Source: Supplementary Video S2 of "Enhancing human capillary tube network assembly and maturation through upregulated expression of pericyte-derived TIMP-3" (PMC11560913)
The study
The authors culture human endothelial cells (ECs, umbilical vein), alone or with human brain pericytes, in serum-free 3D type I collagen gels with defined growth factors. The pericytes carry a doxycycline-inducible transgene for TIMP-3, a metalloproteinase inhibitor. The study asks how raising pericyte TIMP-3 affects capillary tube networks.

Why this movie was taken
It is a control, with ECs only, no pericytes and no doxycycline, and is the second field of this condition. It is a single transmitted-light (brightfield) panel with no fluorescent marker, taken with a 10x objective, one image every 15 min, during the 72-120 h period of culture. The printed clock starts at 0 and appears to restart after 24 h: the last frame reads 21:15, probably about 45 h after the first. Scale bar 100 µm.

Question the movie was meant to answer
How do EC structures behave over this period without pericytes or doxycycline?

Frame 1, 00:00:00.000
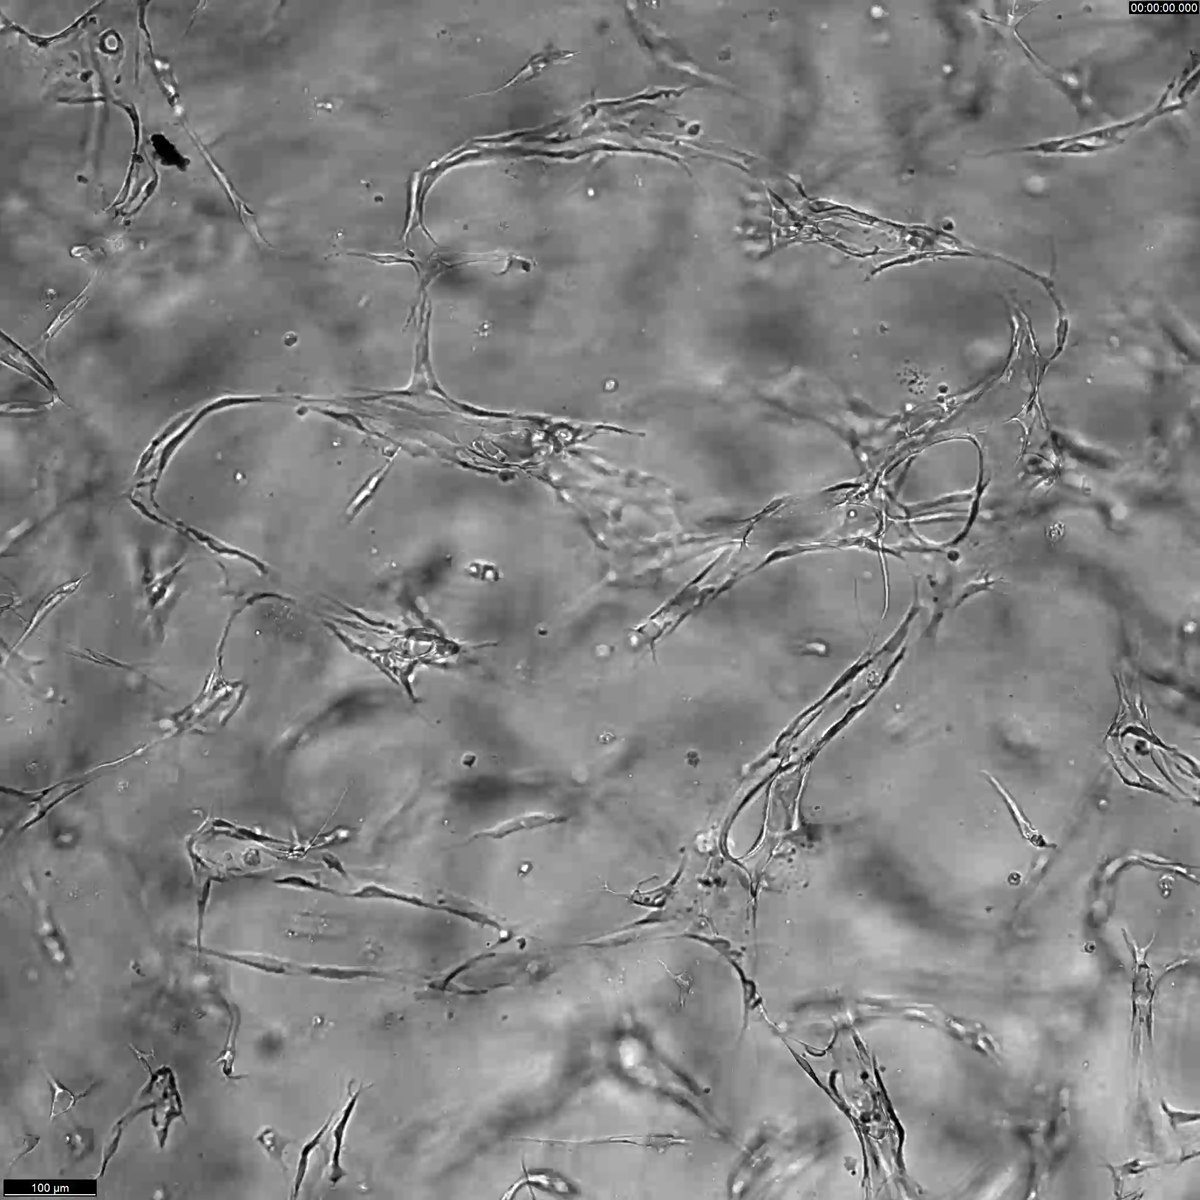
These are human umbilical vein endothelial cells that have been assembling into capillary-like tubes inside collagen I for about three days, with no pericytes present. In work on similar cultures, endothelial cells grip collagen through integrins, hollow out lumens by merging internal vesicles, and use the membrane protease MT1-MMP to dig tunnels through the gel. Tip cells extend, neighbours join them, and tubes widen as matrix is removed. Pericytes normally move along these tunnels, help lay down basement membrane and keep tubes narrow. TIMP-3 would restrain the proteases, so this control shows what endothelial cells do without pericytes or induced TIMP-3.

The network is already well formed but unfinished. Several segments have paired, refractile walls a few tens of micrometres apart with clear space between, probably lumens, although brightfield cannot separate a fluid-filled lumen from a gap in the matrix or prove that it is continuous. Tubes branch and curve around islands of collagen, and some end in spiky processes, consistent with invading tips. Spindle-shaped cells remain isolated, while small round bodies and granular clusters probably mark cells that died. The coming two days will test whether tubes extend, widen, fuse or regress.

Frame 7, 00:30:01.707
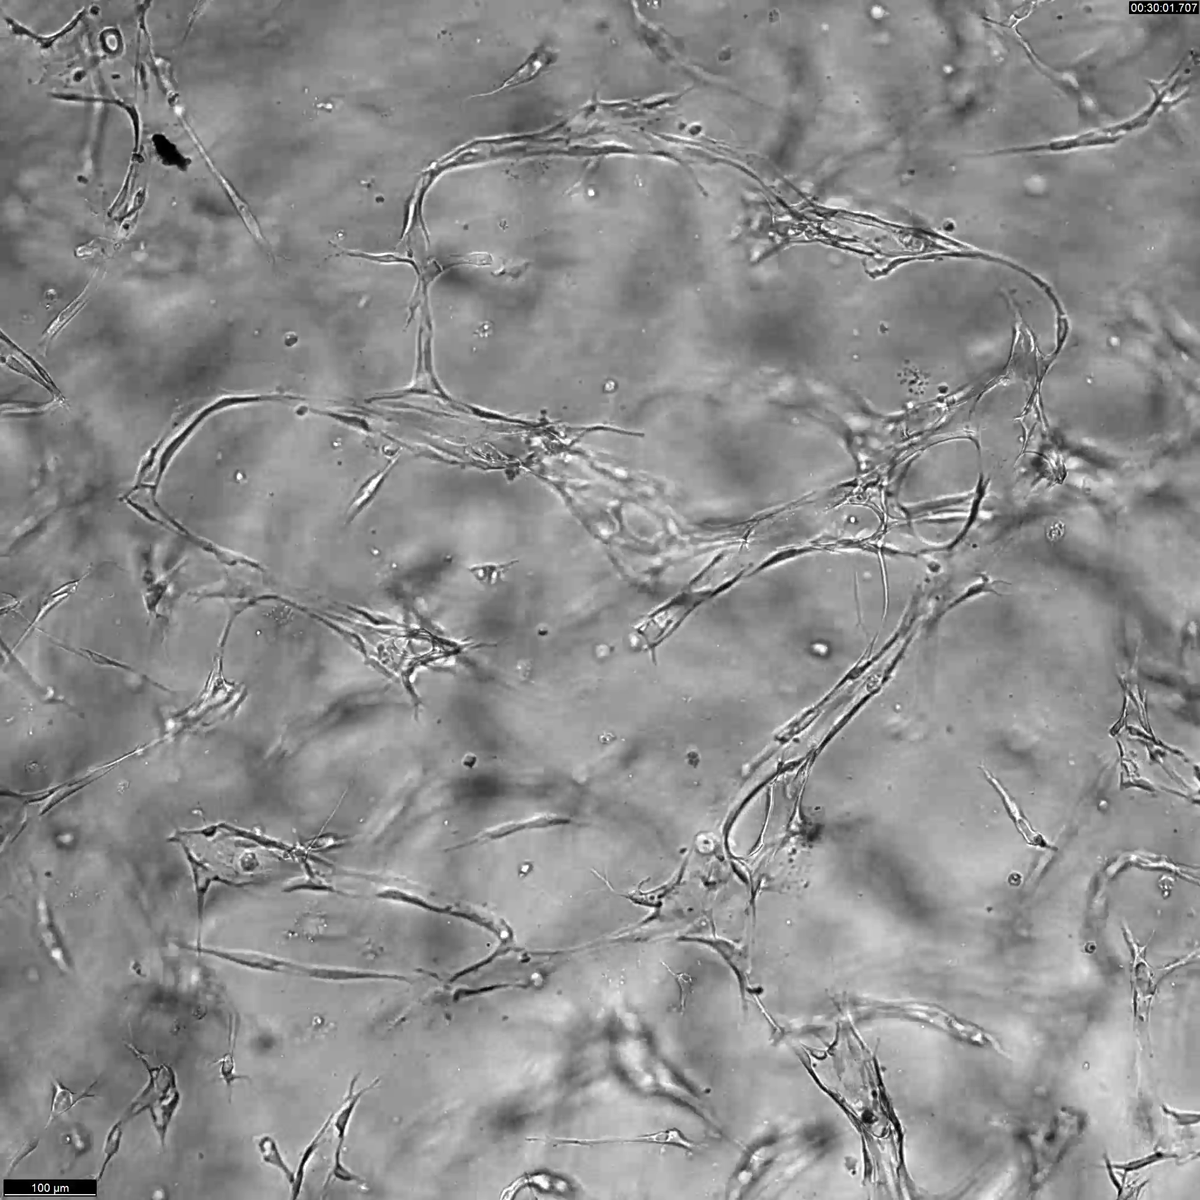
Over the first half hour, the endothelial network keeps its branching plan while its edges and tips stay active. The main arches, the central ring and the long diagonal tube all persist, and the tube's walls remain clearly separated with no obvious widening. At the network's edge, pointed processes lengthen by roughly 10-20 µm from the blunt end of the lower-left loop and from the small branch beside the lower junction. A hair-like process beneath the central ring now appears to touch the diagonal tube, possibly a first contact.

Such fast probing is most likely actin-driven, with integrins gripping collagen; digging a new tunnel with MT1-MMP would normally take longer. An isolated spindle cell near the top has shortened and thickened, suggesting it is pulling in one end.

The upper arch and the middle bridge look more continuous, but a focus shift has sharpened those regions, so this is not yet evidence of fusion.

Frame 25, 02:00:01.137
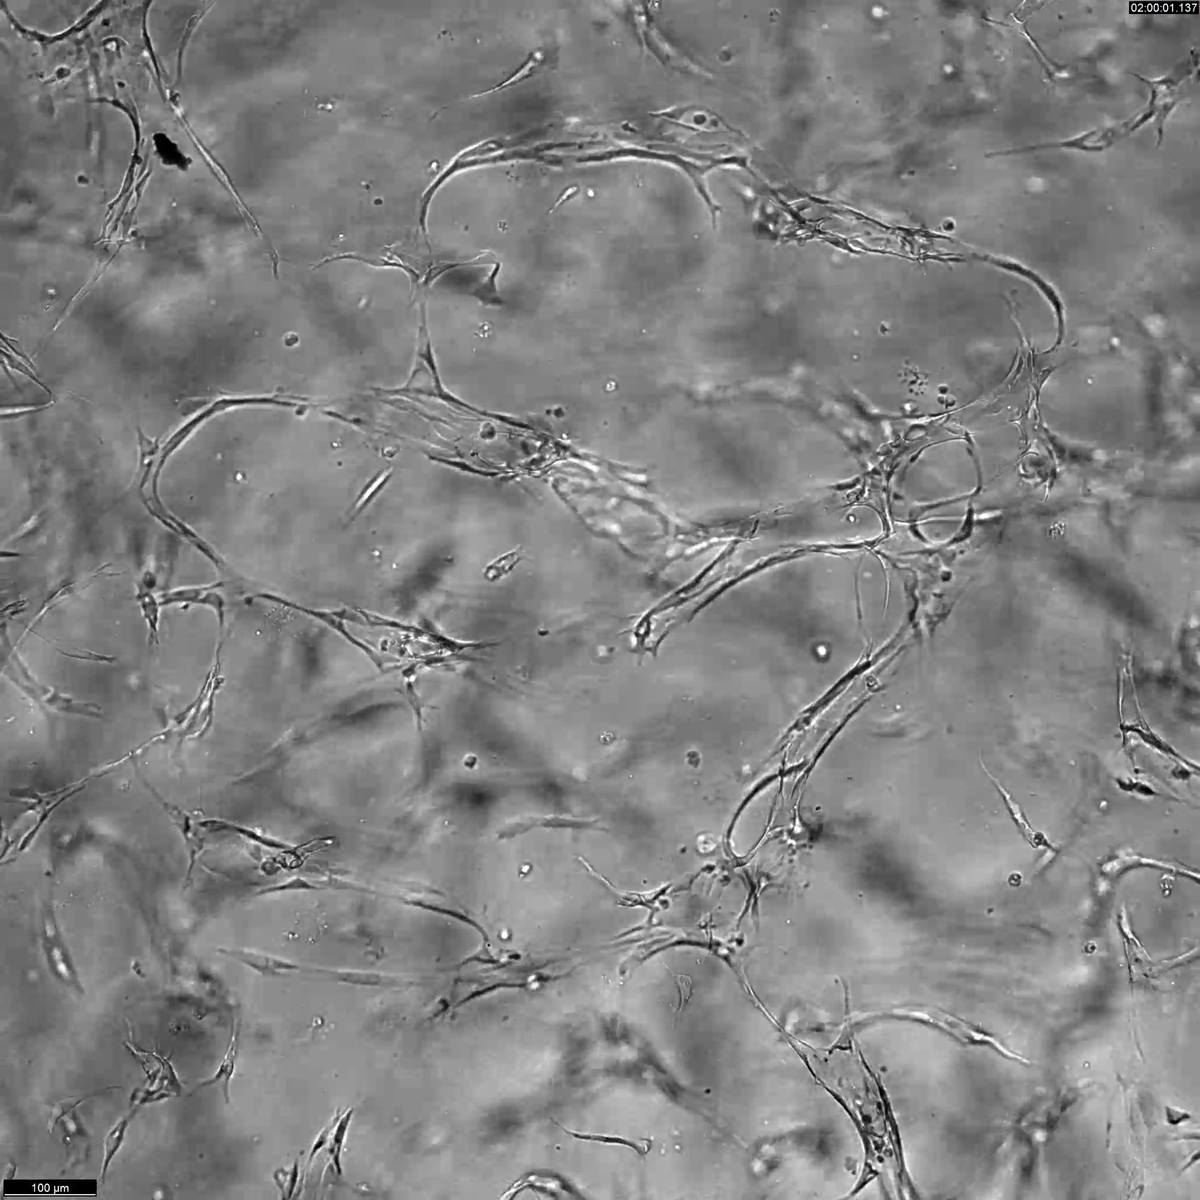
Over these 90 minutes the endothelial cells remodel the network locally, extending at some tips, withdrawing at others and pulling strands into smoother curves. On the left arch, the sharp outer corner rounds off, leaving a short spur. The arch's lower limb now appears continuous with the strand beyond it, and a side branch seems to reach the neighbouring spiky cell. Without a junction marker, these are possible contacts, not proven fusions.

Actomyosin tension against integrin-anchored collagen would explain the smoothing. The long enclosure at lower left instead loses an anchor: the vertical strut joining its spiky cell cluster to the lower wall lets go, and that wall thins and draws its outer end in. Its two long walls stay about 100 µm apart, so this is one side failing rather than a lumen closing, although the lower wall may also be leaving focus.

The process below the lower-left loop's blunt end lengthens by several tens of micrometres, and the lower-right tube's tip also advances. The spur at the diagonal tube's upper end shortens, as does a lone spindle cell's long process. The diagonal tube shows no clear widening.

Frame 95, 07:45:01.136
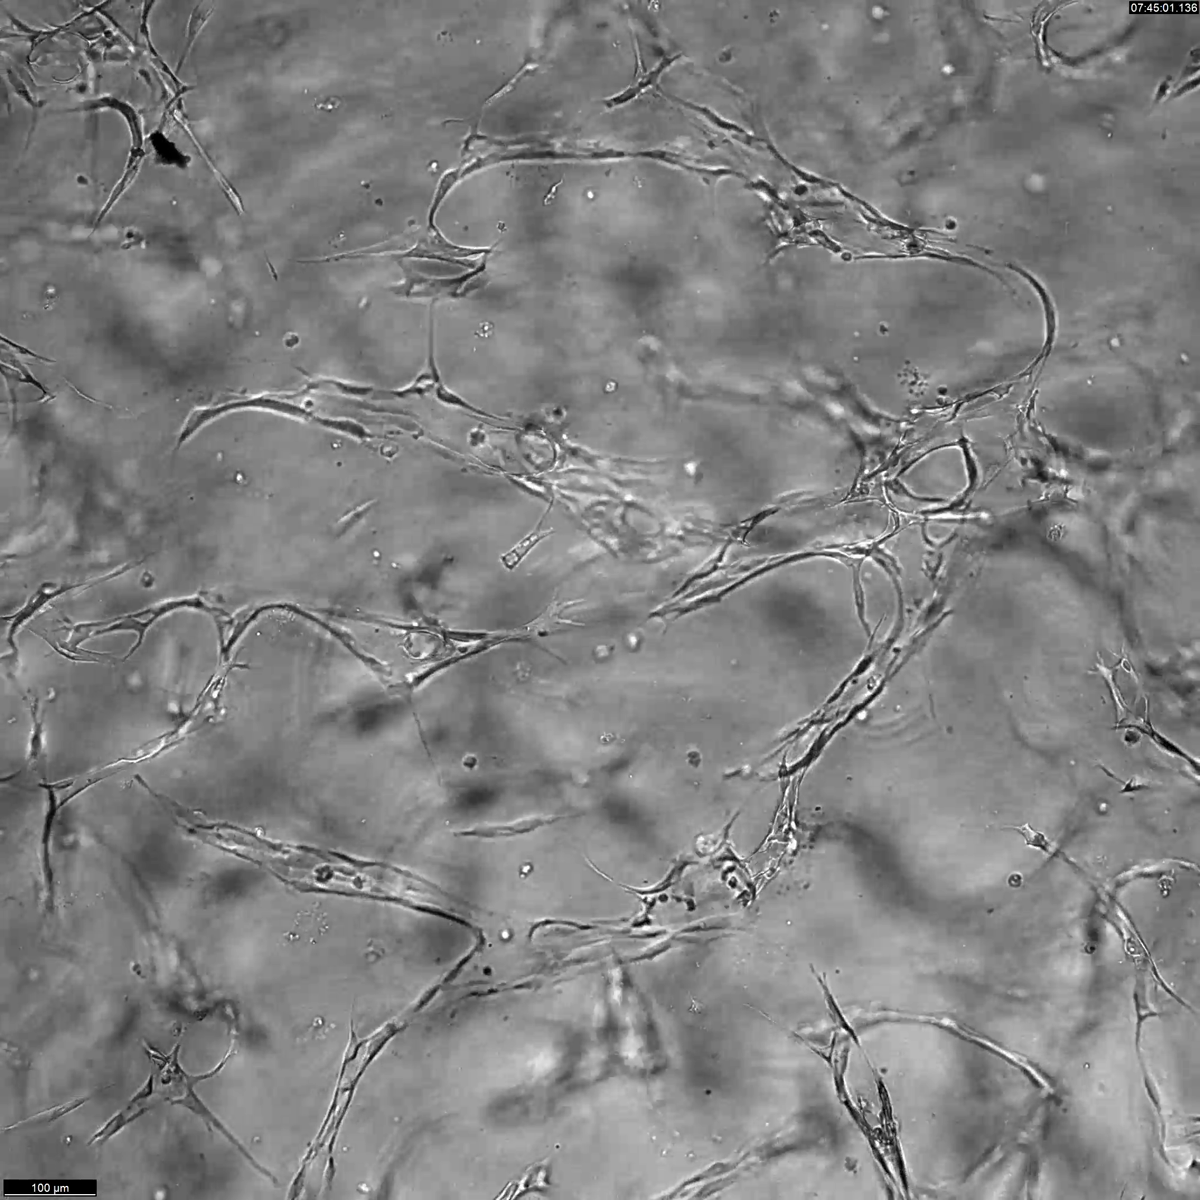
Over nearly six hours the endothelial cells rewire the network, losing some links while building others. The left arch's lower limb thins to a thread, then parts and withdraws by roughly 100 µm, so the continuity suggested at two hours did not last. The strand below bends into a smooth curve with its side branch. The link from the diagonal tube's base to the lower-right tube is also lost, between about 05:00 and 06:15. Gradual thinning before separation suggests actomyosin tension outpacing adhesion, although cell migration could also drain a strand.

Meanwhile, the fine hairs beneath the central ring give way to a smooth curved wall by about 05:00, so the middle tube's lower wall now runs into the diagonal tube. At lower left, a spiky cell cluster merges visually with its neighbouring strand into a broad, two-walled segment, which meets a new branch running downward. These could be tube assembly, but the clear interior does not prove a lumen. The blunt end above it sends a branched tip toward the middle tube, while its downward process thins.

The diagonal tube's lower loop is still widely open at 06:15, but its left wall then breaks up, probably by retraction, though focus contributes.

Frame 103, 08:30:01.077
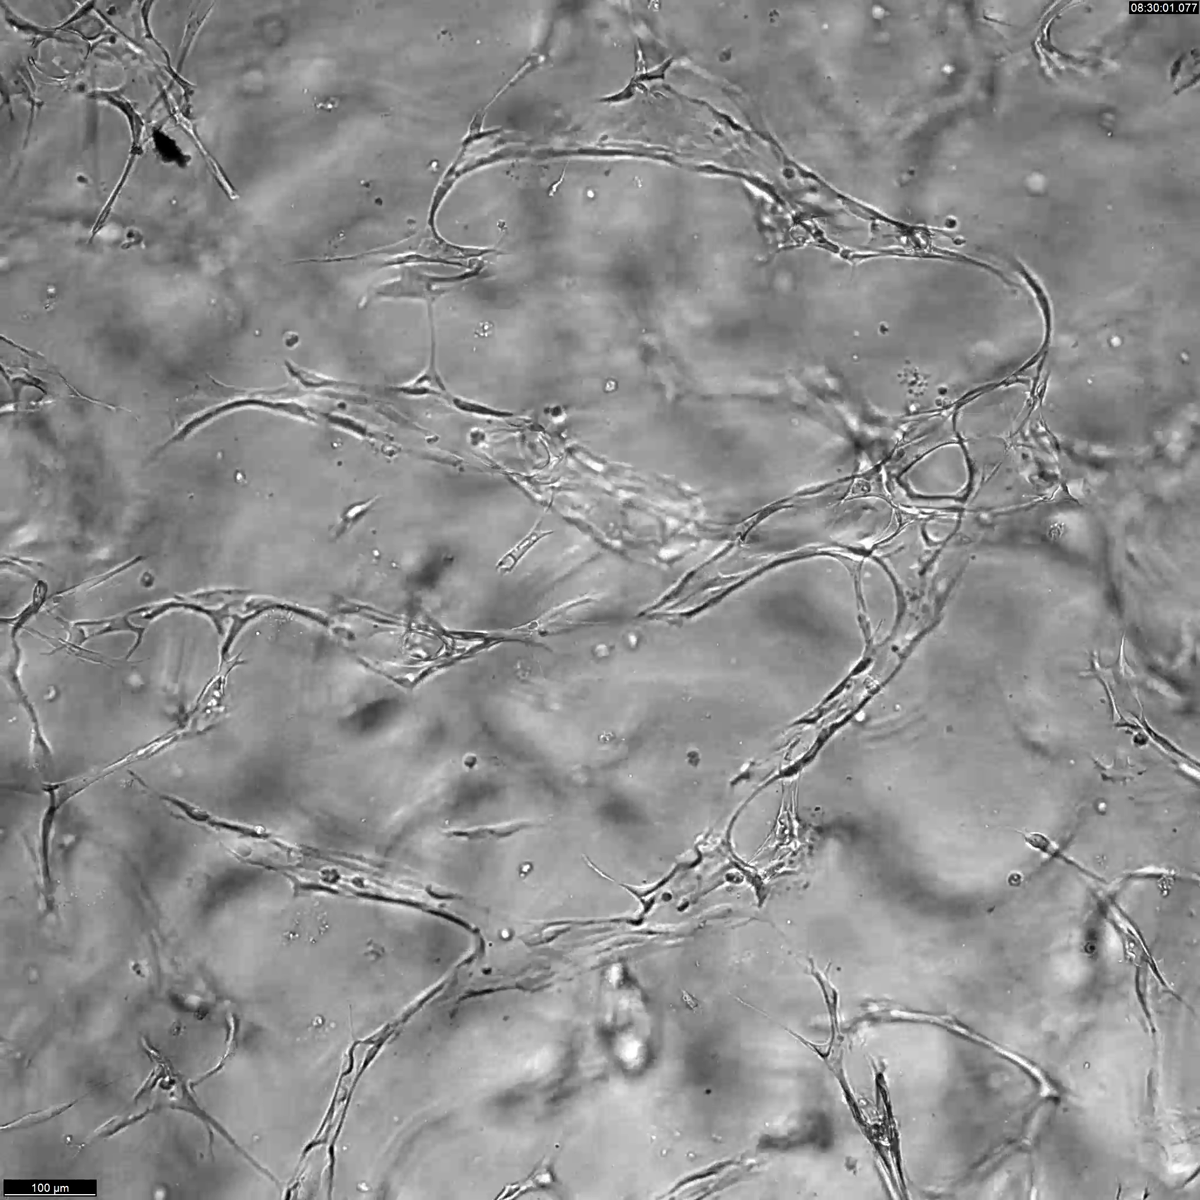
The endothelial cells keep trading connections: they probe across one gap while pulling out of others nearby. The branched tip from the lower-left segment now sends a thin process to the near end of the middle tube, so the two appear to meet; overlap in depth could mimic contact. The same segment's downward process withdraws until it is no longer visible, and the adjacent arch's inner wall thins, then parts, while its outer strand persists. A cell may be moving its adhesions and contractile force toward the more productive side, though that is a guess.

The diagonal tube's lower loop regains its smooth, curved left wall within half an hour, reaching the cells below, so the break at 07:45 was temporary or partly focal. At the lower elbow, cells spread into a broad, sheet-like bridge with the neighbouring strand. By contrast, one wall of the lower-right tube pulls back to a spike, breaking its paired outline, probably through contraction after losing its upper anchorage.

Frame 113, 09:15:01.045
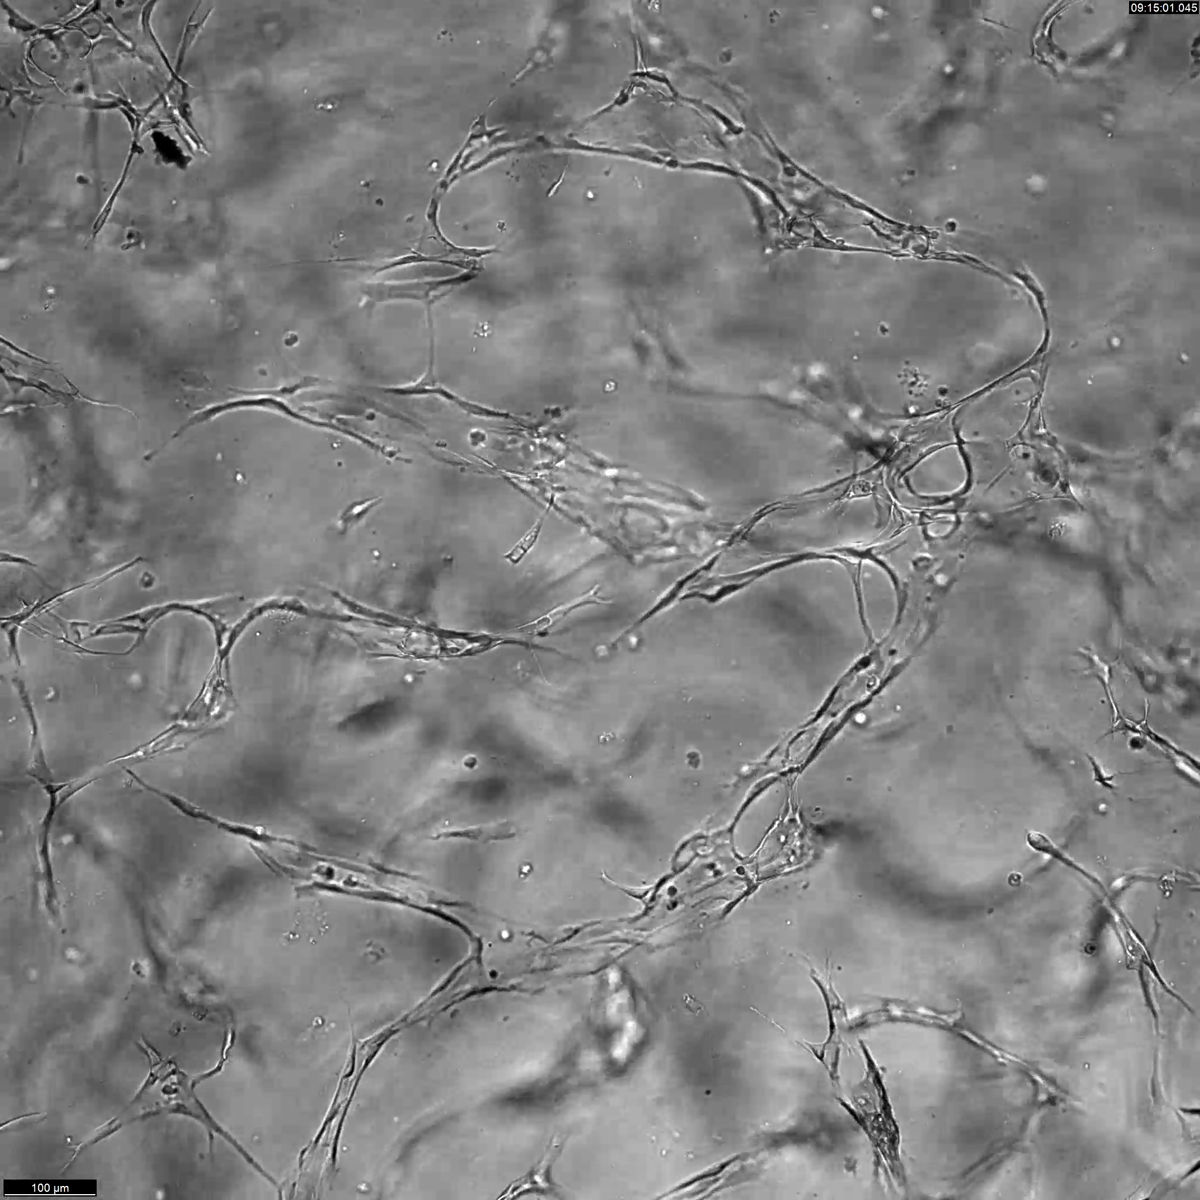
The endothelial cells continue to rearrange under tension, and the possible link between the lower-left segment and the middle tube does not last. The thin process seen at 08:30 withdraws, leaving a forked tip and a separate lower spike, while the middle tube sends a pointed extension of roughly 50 µm into the gap. Both sides are still probing, so the earlier meeting was at best a brief contact.

The lower-left segment's pointed lower wall rounds into a curve within about 15 minutes, then flattens against the rest of the segment. That sequence suggests a local collagen anchor was released and actomyosin then drew the wall in.

Along the upper arch, the left-hand strand leading upward appears to part, although focus may contribute, while the star-shaped cell's process extends to meet the arch. At the diagonal tube's base, the lower spur disappears and cells gather into a smoother, more continuous band. The lower-right spike thickens and advances again, so its retraction was reversible.

